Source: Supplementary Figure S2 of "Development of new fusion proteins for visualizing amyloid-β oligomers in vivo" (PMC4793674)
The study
The authors fuse human amyloid-β 1-42 (Aβ), a peptide implicated in Alzheimer's disease, to the N-terminus of GFP through linkers of different lengths. They study the state and behaviour of the fusion proteins in vitro, in cultured cells and in C. elegans neurons.

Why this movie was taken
To follow the fusion protein over time in living cells. COS7 cells were transiently transfected with a plasmid encoding wild-type Aβ-GFP with the long (14 amino acid) linker, driven by a chicken β-actin promoter. Green is GFP fluorescence and reports where the fusion protein is; there is no second marker. Single panel, ×20 objective, cells kept at 37 °C in 5% CO2. Imaging began 18 h after transfection; the methods give one image every 10 min for 24 h. The printed clock runs from 0h00m to 23h47m over 134 frames, so the average spacing is nearer 10.7 min. No scale bar is visible in the first and last frames.

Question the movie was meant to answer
When and how does the fusion protein appear in the cells, and how do its amount and distribution behave over time?

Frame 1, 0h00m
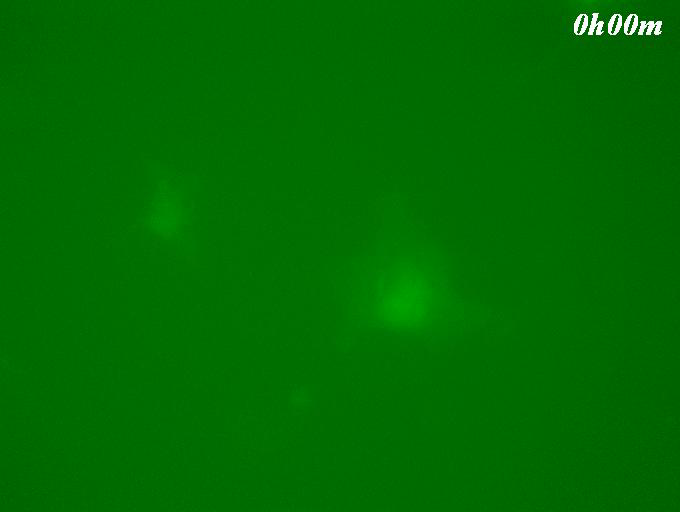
COS7 cells, flat fibroblast-like cells from monkey kidney, are being made to produce human Aβ1-42 joined to GFP. Cells that took up the plasmid transcribe it from the strong β-actin promoter, and ribosomes make the Aβ segment first, then the linker and GFP. Aβ42 is hydrophobic and self-associates; in bacterial screens, the glow of GFP placed behind Aβ reports how strongly the Aβ aggregates (PMC12186678). The long linker probably gives GFP room to fold, so fluorescence reports only fusion protein whose GFP has folded and matured, not all the Aβ made. The movie asks whether this protein accumulates, stays dispersed, gathers into inclusions or is cleared, and whether the cells tolerate it.

Eighteen hours after transfection, expression has begun and differs from cell to cell. The cell near the centre stands about half as bright again as the background, and its neighbour only about a quarter, as expected if plasmid dose and onset of expression vary. In both, the fusion protein appears diffuse, strongest over the cell body and fading into thin spread margins, which may simply reflect cell thickness. No distinct inclusions are resolved, but the small oligomers of about three molecules reported for this kind of fusion in COS7 cytoplasm (PMC6874556) would be invisible here. A glow at the top edge probably comes from another expressing cell lying mostly outside the field. A tiny faint spot could be a weak expresser or debris. Untransfected cells are unseen, so dark areas need not be empty.

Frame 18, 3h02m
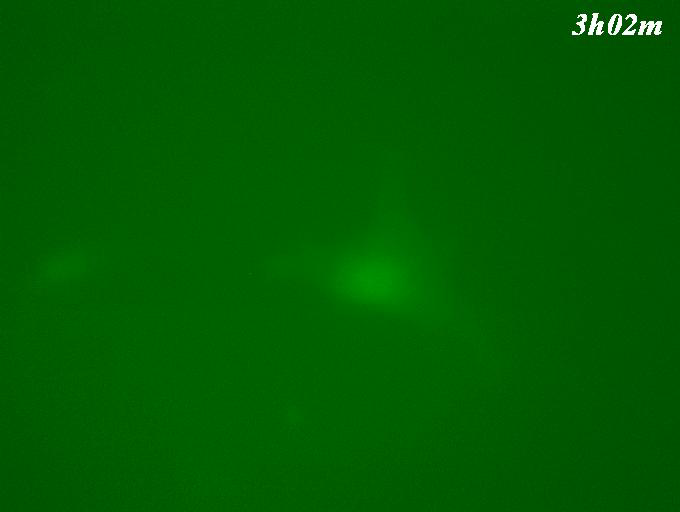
The two expressing cells are crawling and reshaping while their pool of folded Aβ-GFP stays low and diffuse. The dimmer cell holds its place for over an hour, then elongates and moves away from the central cell, mostly in the last hour. The central cell shifts only slightly and redraws its outline into several tapering arms, so stage drift cannot explain both movements. Actin-driven protrusion with myosin pulling in the trailing parts probably powers this, as in other fibroblast-like cells. Both cells therefore still adhere and move at this protein level.

The central cell makes no clear net gain in fusion protein: its signal above the falling background dips by about a tenth in the first hour and a half, then returns close to its starting level. New synthesis may be slow, or roughly balanced by degradation. The neighbour dims markedly within the first hour and stays dim, through protein loss, thinning or defocus. Faint signal follows the central cell into its arms, which fits at least some dispersed protein. Mottling over the cell body comes and goes, and no lasting inclusion is resolved in these blurred views. The glow at the top edge fades away by about 2h30, probably as that cell moves off.

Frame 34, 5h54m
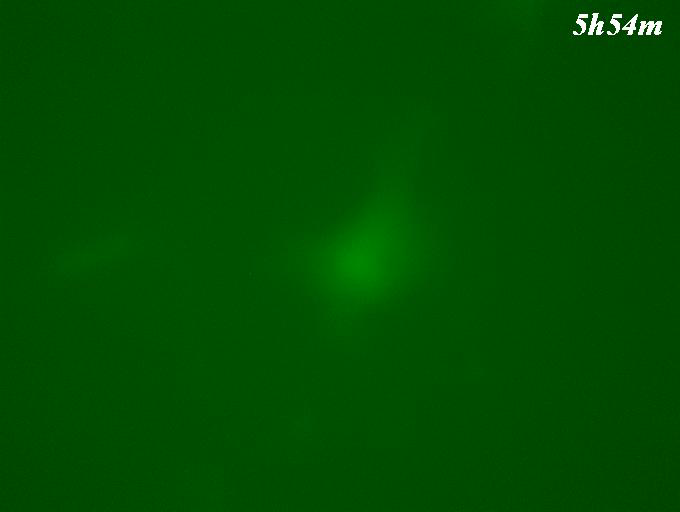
Both expressing cells are repolarising while their folded Aβ-GFP stays dispersed, and the central cell is slowly gaining protein. The central cell withdraws its long arm facing away from the neighbour, mostly between about 4h and 5h. By 5h00 it has put out a short new protrusion from its underside, and the opposite arm later lengthens. The neighbour moves away until about 4h20, then reverses and comes back as a thin, elongated cell. Probably new actin-rich fronts and adhesions form at one site while actomyosin contraction and adhesion release retract another. Such turnover suggests that the fusion protein has not stopped motility.

The central cell's total signal above background rises by about a quarter to a third, mostly before about 4h20, and then levels off, although its peak brightens only slightly. Synthesis of folded fusion protein therefore probably outpaces its loss for a while, and the extra protein spreads through the cell, since no inclusion is resolved. The neighbour fades, perhaps through thinning, defocus or protein loss, so the central cell's gain is not a general brightening of the image. A faint patch grows at the top edge after about 5h; it could be a cell arriving or returning, or one beginning to express.

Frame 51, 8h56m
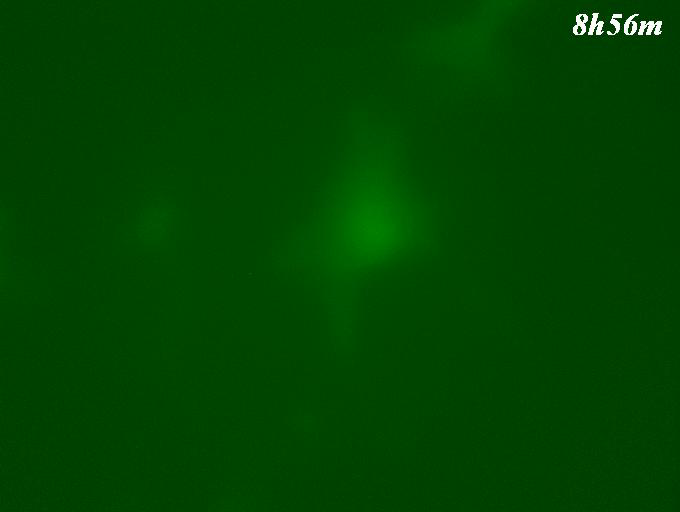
The central cell is shifting its body into its upper arm while keeping its Aβ-GFP dispersed. The slender, slanting arm gives way to a broader, more upright one by about 7h. The body advances toward it, mostly between 6h26 and 7h30, while the protrusion from its underside lengthens into a narrow tail. The underside thus now looks like a rear still held by adhesions, with a concave edge beside the tail that suggests actomyosin tension between anchor points.

The neighbour shortens by 6h26, moves closer until about 7h, then nearly stalls and becomes more compact, probably by withdrawing its ends, though focus could contribute. The faint patch at the top edge proves to be a third expressing cell: it crawls in gradually and spreads a broad front by 8h56, leaving a narrower part behind.

The central cell's peak signal holds over a falling background, but its total signal still creeps up, by about a tenth over the body and up to a third when its thin margins are counted. Slow accumulation therefore probably continues, mostly as dispersed protein. No inclusion is resolved.

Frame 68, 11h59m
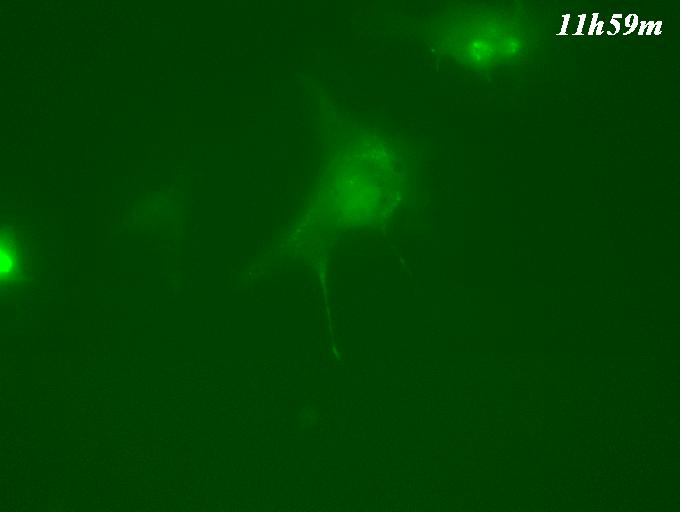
The central cell keeps advancing away from its anchored tail, and its Aβ-GFP now proves not to be uniformly dispersed. The tail tip stays almost in place while the shaft thins into a fibre, probably membrane and residual cytoskeleton stretched from persistent adhesions. The opposite arm narrows and swings toward the neighbour's side.

Fine puncta dot the cell's rim and lower arm, around a brighter rounded region that could be nucleus or simply thick cytoplasm. They may be small aggregates or vesicles carrying the protein. All cells sharpen together after 11h26, so focus improved and the puncta may be older than their first clear view. The cell's total signal was already creeping up before the focus improved, so slow accumulation probably continues as well.

The third cell brings its brighter body into view from 9h28, then becomes compact; by 11h59 it shows two bright, rounded, granular foci, candidate inclusions. A fourth cell shows as a faint glow at the left edge by about 9h20 and brightens steeply from about 10h until it saturates, through entry, accumulation or both. The neighbour stays dim, so protein load differs widely between cells.

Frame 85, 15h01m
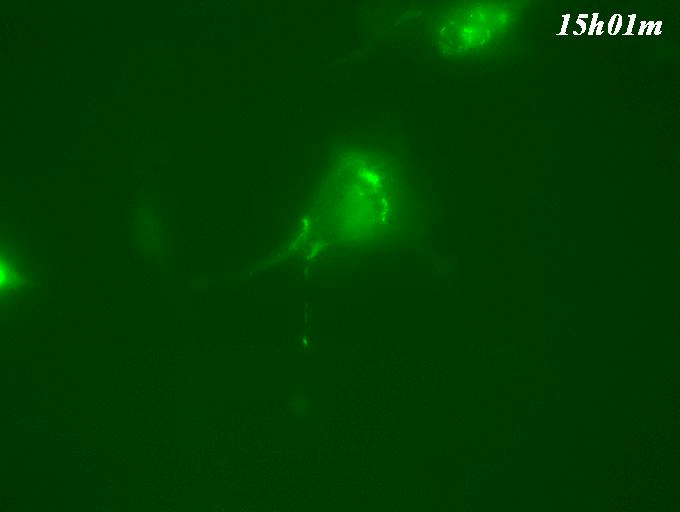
The central cell is concentrating part of its Aβ-GFP into bright local deposits while a diffuse pool remains. Its puncta brighten steadily, and by 15h01 they form a dense patch and an arc beside the rounded region, plus short strips at the roots of the lower arm and tail. That region stays smooth, which would fit a nucleus containing diffuse protein flanked by deposits, though no marker confirms it. Aggregates may be growing and coalescing, perhaps helped by dynein transport inward; vesicles, lysosomes or autophagosomes could look the same. Focus alone is a poor explanation, since the neighbour stays blurred and dim.

The upper arm withdraws by about 14h29, while the lower arm becomes a long, thin process. This narrowing may help crowd the puncta. The tail breaks into beads, leaving a bright tip near its old anchorage.

The third cell now carries many puncta, so its two earlier foci were not its only deposits. It still extends thin processes, so visible deposits have not abolished shape change.

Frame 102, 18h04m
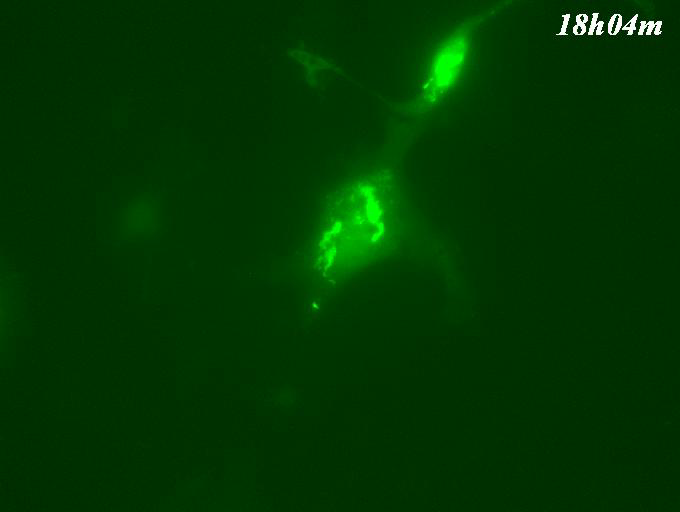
The central cell is packing Aβ-GFP into larger, lasting assemblies while staying mobile. Its dense patch and arc join by about 17h31, and the strips opposite thicken into a second irregular band beside the smooth, nucleus-like region. Growth is gradual, with the strongest gain after 16h59. Diffuse signal persists there, so synthesis probably replenishes what the deposits take up. Their persistence and merging fit growing aggregates, but clustered protein-filled vesicles remain possible.

The long lower arm withdraws by about 17h, probably crowding its deposits toward the body. The tail's bright tip, long nearly fixed, now moves inward, suggesting adhesion release and contraction. Another arm spreads beneath a concave edge.

A thin sheet appears between the central and third cells from about 16h; its owner is unclear, and overlap need not mean protein transfer. The third cell crawls closer and narrows, its puncta blending into a brighter mass, through accumulation, thickening or both, while it trails a thread with a flared, probably adherent end. The left-edge cell disappears after 16h59, more likely by leaving view than by clearing its protein.

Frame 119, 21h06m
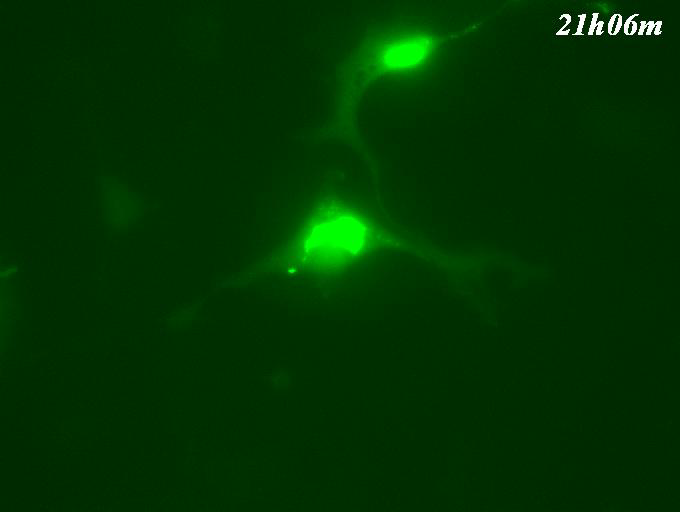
The central cell is gathering its separate Aβ-GFP deposits into one compact mass beside the smooth, nucleus-like region. The two bands thicken and draw together, bridge by about 19h40, and fill into a single body by 21h06, leaving the diffuse region along its lower side. This resembles aggresome formation, in which dynein carries aggregates to the centrosome in other cells, though clustered vesicles and cell-body contraction remain possible. The signal is saturated, so true amount and inner structure are hidden. The cell still spreads two long lateral arms, and its bright tail tip follows the body, so a large deposit has not stopped remodelling.

The third cell also condenses, its puncta lost in one bright mass by about 19h40. It withdraws its flared thread and, after 20h02, shifts into the intervening sheet, which thins toward the central cell; that sheet is therefore probably the third cell's. A bright sliver at the left edge from 19h08 supports the earlier view that the fourth cell left the field rather than cleared its protein.

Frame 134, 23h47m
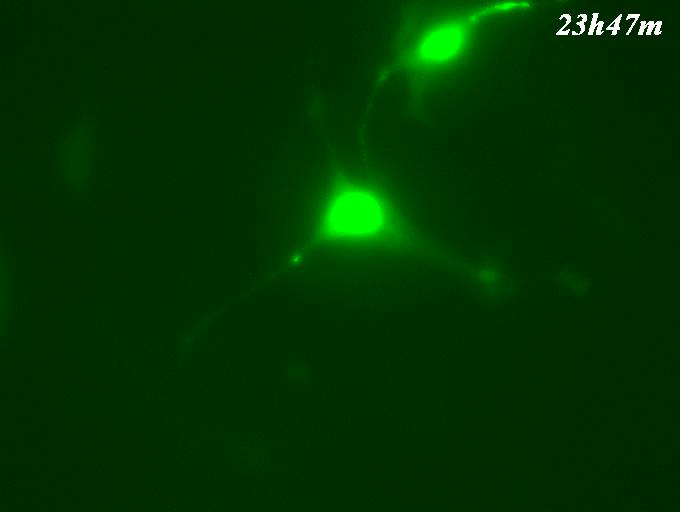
The central cell is drawing its body into a compact, three-armed shape, and its Aβ-GFP mass now fills the cell centre. The mass rounds up without covering more area, which stays nearly constant until the slightly defocused last view, while the diffuse, nucleus-like region beneath it shrinks from about 22h and is gone by 23h15. Contraction probably stacks the cytoplasm over the nucleus, so this change reflects cell shape more than aggregate growth, although saturation hides any further packing inside the mass. The cell sends up a new arm from 22h00, while the forked arm narrows to a bulb and leaves its former tip behind as a faint patch.

The third cell collapses its sheet into a beaded fibre and draws a swelling along it toward its body, supporting its ownership of the sheet. On its far side a bright spot enters along a thread at about 21h40 and becomes a long bright strip from 22h21, its front advancing toward the cell. It may be protein-laden cytoplasm being pulled in or another cell's process.

Neither heavily loaded cell visibly clears its protein or lyses by the end; both still remodel, though longer-term toxicity remains untested.

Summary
Transfected COS7 cells make Aβ-GFP from the plasmid, and only protein whose GFP has folded fluoresces. Aβ42's self-association competes with dispersal and degradation. From 0h00 to about 9h, the central cell holds a low, apparently diffuse pool that stays level for 3 h and then rises slowly, while the cell crawls and swaps protrusions, probably through actin and adhesion turnover. At 11h59, in sharper focus, it shows fine puncta at its rim and in one arm. They brighten by 15h01, form two irregular bands beside a smooth, nucleus-like region by 18h04, and join into one mass by 21h06, whose area then barely changes. Aggregation with inward transport probably contributes, but clustered vesicles and cell contraction could also do so. The third cell enters gradually after about 5h, brings its body into view at 9h28, carries bright foci at 11h59 and also condenses its signal into one mass. The neighbour stays dim and without visible deposits. By 23h47 both loaded cells have compact bodies with long processes, and neither has visibly lysed or cleared its protein.

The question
The movie answers it partly. Fusion protein is already present at 0h00m, 18 h after transfection, so its first appearance is missed. The central cell's signal above background, measured over its body, is unchanged at about 3h, about 1.4 times its start at 9h, about 2.4 times at 15h and more than 4 times at 21h. Fluorescent protein therefore very probably accumulates, slowly at first and faster after about 12h, and shifts from mostly diffuse to concentrated in the loaded cells: 11h59 shows puncta, 18h04 shows bright bands with a remaining diffuse pool, and 23h47 shows one compact mass. These ratios are approximate, because cell contraction gathers signal over the body and saturation hides late gains. The onset of puncta is uncertain because earlier frames are blurred. GFP alone cannot distinguish aggregates from vesicles, and only two cells show the full condensation. Even the diffuse pool need not be monomer: such fusions were reported as oligomers of about three molecules in COS7 cytoplasm, and to stop short of fibrils in vitro (PMC6874556), so a bright mass should not be read as amyloid fibrils.

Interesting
First, the central cell builds separate bands beside a nucleus-like region before merging them. In COS-7 cells another GFP-tagged, aggregating protein gathers in the same stepwise way, with small aggregates merging and moving along microtubules into a perinuclear aggresome (PMC1090566). Trapping in lysosomes or autophagosomes could look similar. I am confident of the merging, but not of the mechanism. Nuclear, γ-tubulin, vimentin and LAMP1 markers, FRAP, and dynein or microtubule inhibition would help.

Second, the dim neighbour keeps moving without visible deposits while brighter cells condense their protein, and the central cell's deposits grow only after its diffuse signal has slowly risen. Deposition may need a threshold concentration; I am only tentative, given few cells and poor early focus. Titrating an inducible promoter, with a co-expressed reference fluorophore and a GFP-only control, would test this.

Third, the central cell's tail keeps a bright tip that later follows the body, and a faint patch remains at a former arm tip. Retraction may strand protein and perhaps shed it, as migrasomes do in other cells. The stranding is fairly clear, the shedding speculative. Membrane and tetraspanin-4 labels with confocal imaging could show whether the patch is detached, and whether other cells take it up.

